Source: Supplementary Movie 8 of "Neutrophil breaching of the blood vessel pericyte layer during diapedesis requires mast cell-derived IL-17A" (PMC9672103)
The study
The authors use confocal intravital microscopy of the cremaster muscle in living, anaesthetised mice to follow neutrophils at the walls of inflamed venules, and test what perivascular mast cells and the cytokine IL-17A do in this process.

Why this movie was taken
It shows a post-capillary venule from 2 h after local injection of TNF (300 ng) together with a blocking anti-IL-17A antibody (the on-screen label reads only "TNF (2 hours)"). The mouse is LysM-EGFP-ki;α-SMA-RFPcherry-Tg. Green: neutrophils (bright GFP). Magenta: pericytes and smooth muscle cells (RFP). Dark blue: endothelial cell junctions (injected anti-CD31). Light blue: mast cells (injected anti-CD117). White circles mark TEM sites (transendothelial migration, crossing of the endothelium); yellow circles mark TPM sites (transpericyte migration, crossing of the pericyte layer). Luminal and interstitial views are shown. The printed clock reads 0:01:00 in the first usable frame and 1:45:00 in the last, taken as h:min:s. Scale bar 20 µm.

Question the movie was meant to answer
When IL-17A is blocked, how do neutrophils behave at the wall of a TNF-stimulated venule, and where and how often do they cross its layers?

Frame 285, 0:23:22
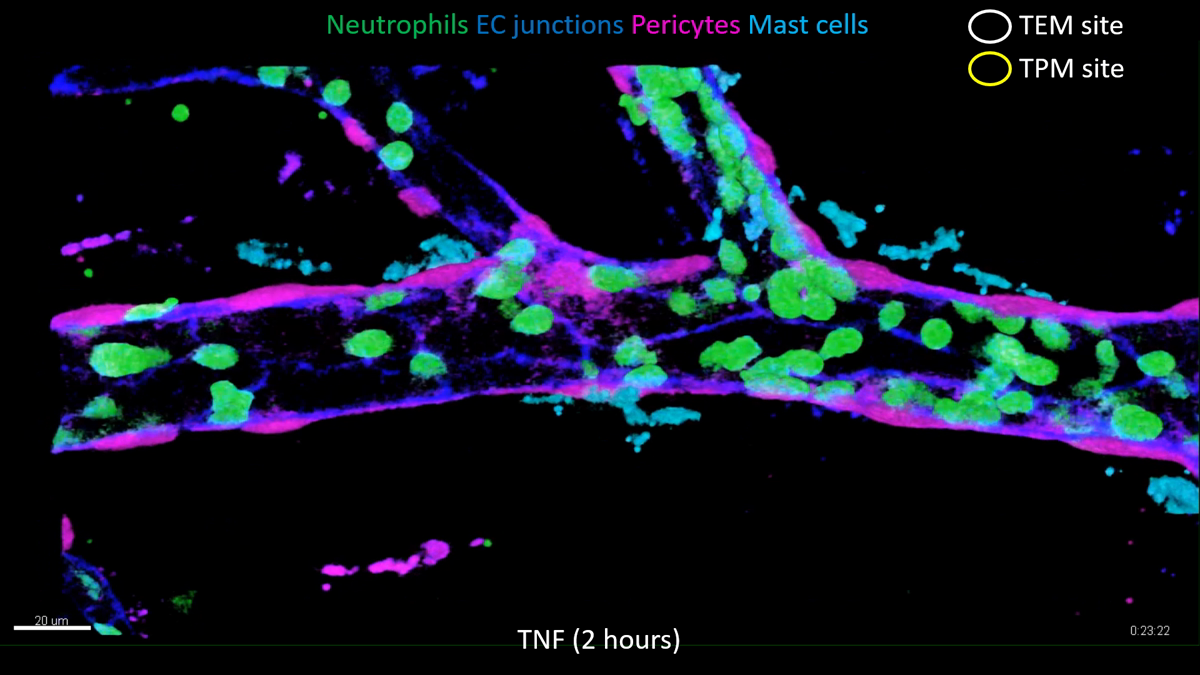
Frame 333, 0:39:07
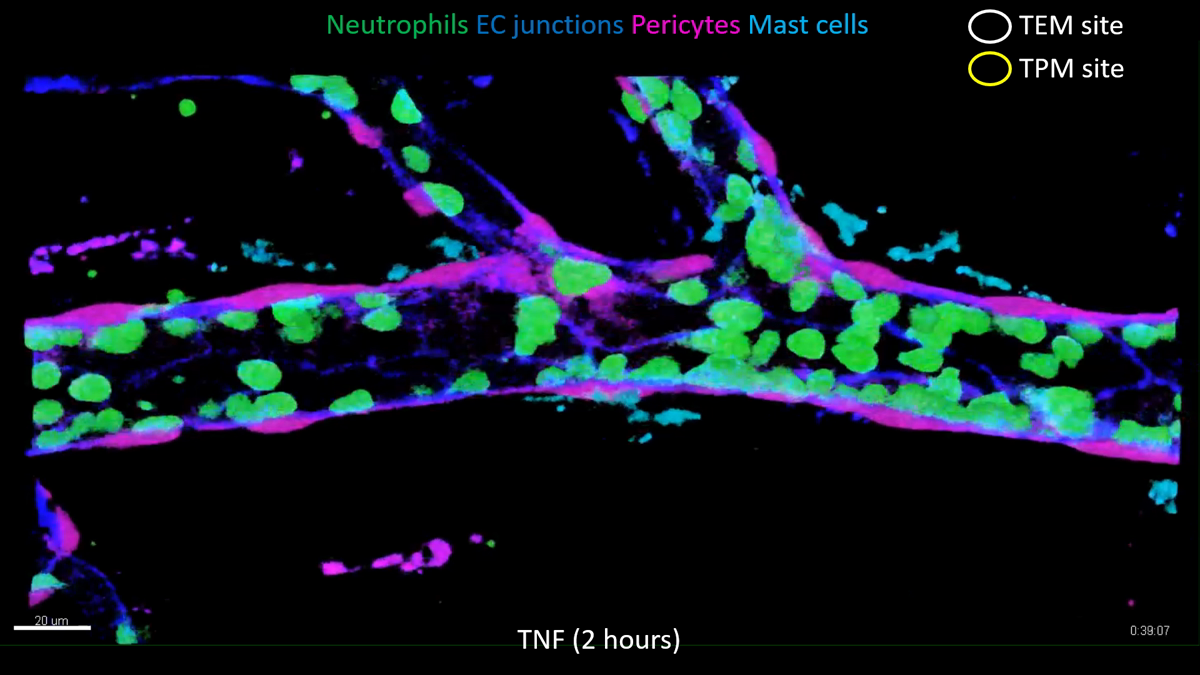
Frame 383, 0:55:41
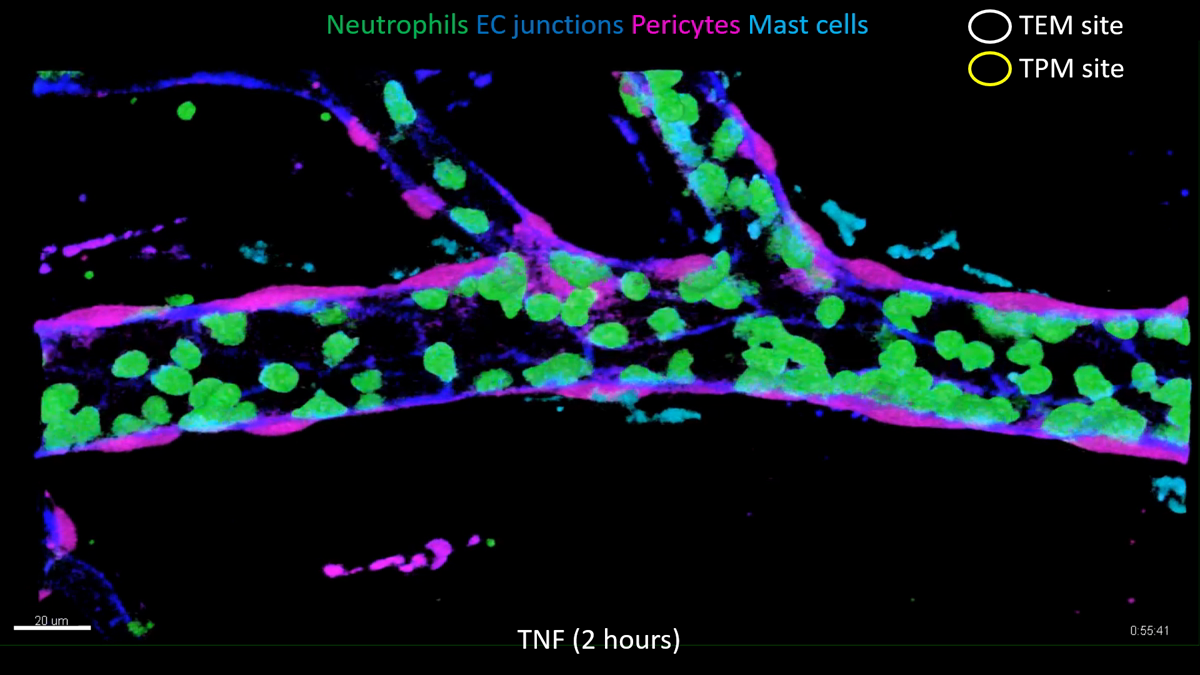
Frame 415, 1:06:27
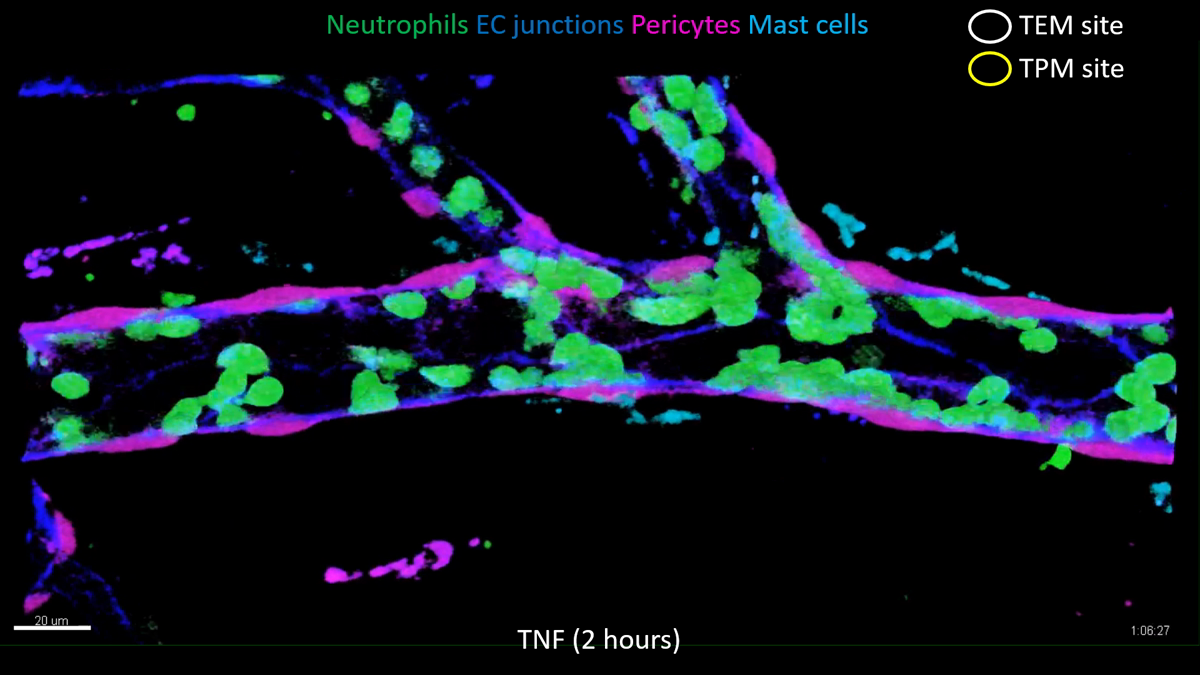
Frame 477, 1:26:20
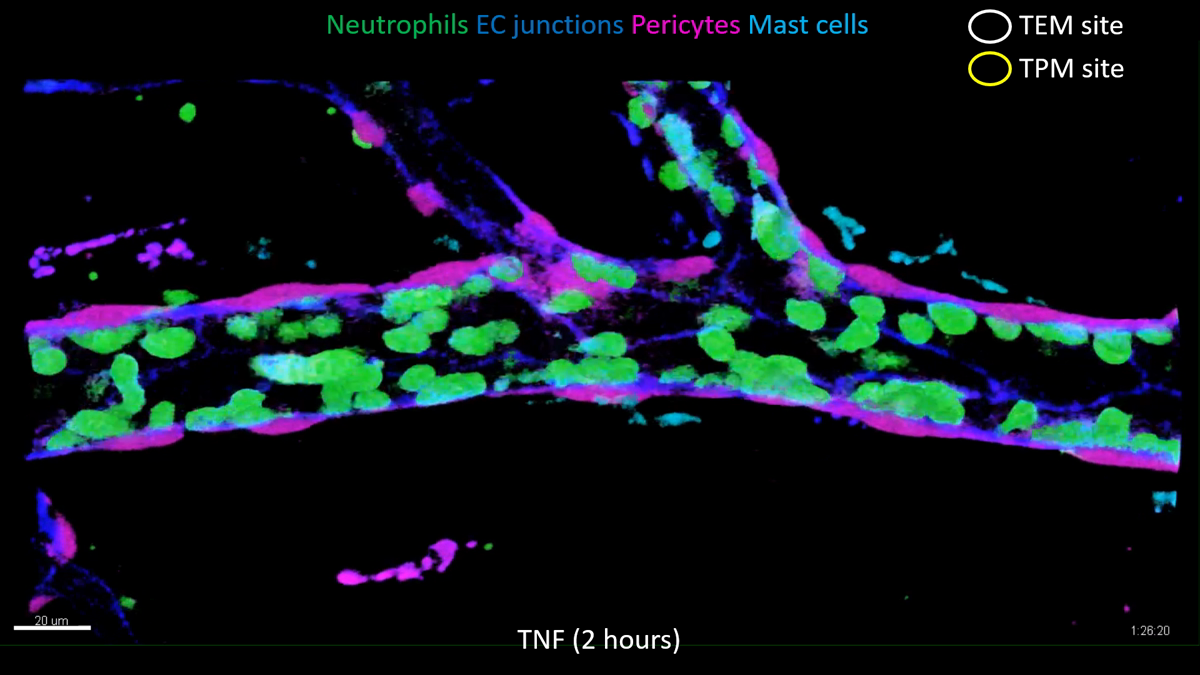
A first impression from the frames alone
Neutrophils that breach the pericyte layer stay parked beside their exit gaps. GFP-positive bodies stay just outside the sheath for about 100 min (upper right-hand branch), about 80 min (upper-left wall) and about 30 min (mid-branch). None is seen moving into the tissue, even when luminal cells leave late. This suggests a final step, rear release or the switch to interstitial migration, that can be limiting apart from opening a pericyte gap. IL-17A may act on that step. Weak tissue chemokine, rear retention or successive cells occupying the same spot are alternatives. There is no control antibody here.

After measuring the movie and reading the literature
Escaped neutrophil lingers outside its exit gap
In one inflamed mouse venule with IL-17A blocked, at one of four marked exit sites a neutrophil squeezed through the outer cell layer and a body then stayed beside the hole for over an hour, and at a second site probably one did so for about half an hour.

What is missing comes first: there is no control-antibody dwell time, no label that identifies single cells, and no second anti-IL-17A movie in this check. The cause of any delay is therefore untested.

A neutrophil leaving a venule crosses endothelium, then pericytes, and must finally let go of the wall. The first reader saw cells parked outside three exit gaps for about 100, 80 and 30 minutes. The movie marks four such exits. One firmly supports the claim. At the upper-left wall a tip emerges at 24 min, the cell passes through an hourglass, and a body stays over the gap to 106 min. It is present in 66 of 67 time points after 40 min, and along the wall it is stiller than all 60 same-size boxes in the lumen, where cells turn over. It still changes shape.

A second site, mid-branch, is probable: an isolated body in 33 of 34 time points over 33 min. But it stretches away at 90-95 min and a compact body is back at 96.6 after a 3.3 µm jump, so replacement is possible, and its box measure does not differ from the lumen. The 100-minute upper-branch claim fails: field edge, nine empty time points. The fourth, lower right, oscillates through its gap. A caution applies to all: lumen boxes are about 99% occupied, so presence alone proves nothing.

So leaving the sheath and leaving the wall can be separate in time, seen in one cell and probably two. Whether the rear is tethered is not resolved.

IL-17A's role is open. Movie 7, mast-cell-deficient, shows one cell stationary after exit, and its legend says so, which puts the behaviour partly in the source paper. Anti-IL-17A flattens the ICAM-1 and CXCL1 rise near mast cells, though not their totals. Against a role, Movie 4 without antibody also has a motionless GFP cell, though its tracked cells leave. Figures 2 and 3 measure crawling and exit counts, not dwell outside.

The behaviour is known. In the same model, GPR84-deficient neutrophils show prolonged attachment, perivascular arrest and aborted exits, against about 12 min attachment in wild type; CD31 acts on the same step elsewhere. What is left as new is one, perhaps two, of four exits in one anti-IL-17A venule. Observation partly confirmed; a new case of a known kind.

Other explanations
1. Successive cells at one spot. For: nine empty time points at the upper branch; mid-branch loss and 3.3 µm return at 90-97 min, its box measures within the lumen range; lumen boxes look full despite turnover. Against: left-site stillness beyond 60 of 60 lumen boxes. Likely about 65% upper branch, 40% mid-branch, 15% left.

2. Ordinary lingering in any TNF venule. For: still round GFP cell in Movie 4 without antibody, though not seen to exit. Against: tracked Movie 4 cells leave; published wild-type attachment about 12 min. About 45%.

3. Incomplete exit, rear in the gap. For: residual wall GFP at the left site, re-shrinking at the lower right. Against: rear not resolved. About 40%; compatible with the best explanation.

4. Laser damage or declining tissue. For: little interstitial movement, mast-cell label fades. Against: luminal cells move and exited bodies change shape. About 15%.

5. Debris or resident macrophage. Against: emergence is watched at the left wall; the bodies are amoeboid. Under 5%.

6. Departure in z hidden by projection. Could explain the lower-right loss, not bodies that remain.

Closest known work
Nearest: PMC13694715 (opened by passages), GPR84 and uropod de-adhesion. Same reporters, TNF cremaster and confocal imaging. Wild type attaches about 12 min at the exit site; Gpr84-/- shows prolonged attachment (scored as over 30 min), spherical perivascular arrest, and probing or aborted TPM. Same behaviours as our left-wall body and lower-right oscillator; differs in cause.

PMC9672103, the source (opened): stationary after TPM in a mast-cell-deficient mouse (Movie 7 legend); differs in not reporting it for anti-IL-17A.

PMC10431918 (opened by passages): CD31 promotes uropod detachment from the outer wall; cites Hyun 2012 for delayed detachment. Differs in stimulus, tissue, molecule.

Abstracts only: PMC6456621; PMC3448630 and PMC6303217.

Left as new: only that 1 (perhaps 2) of 4 exit sites in one anti-IL-17A venule shows it.

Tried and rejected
Occupancy as proof of one parked cell: rejected, because lumen boxes are also about 99% occupied. Box tracking of the mid-branch: contaminated by wall and luminal GFP and within the lumen range; replaced by component segmentation, which still leaves the 90-97 min ambiguity. Across-wall SD at the left site: box-limited. Early tracking boxes missed their targets and were corrected. Drift: excluded by registration and a fixed dot. The interstitial half shows only author-selected surfaces, so no dwell from it. Dwell in Movies 4 and 6 was not measured: rotating views or crowded cells.

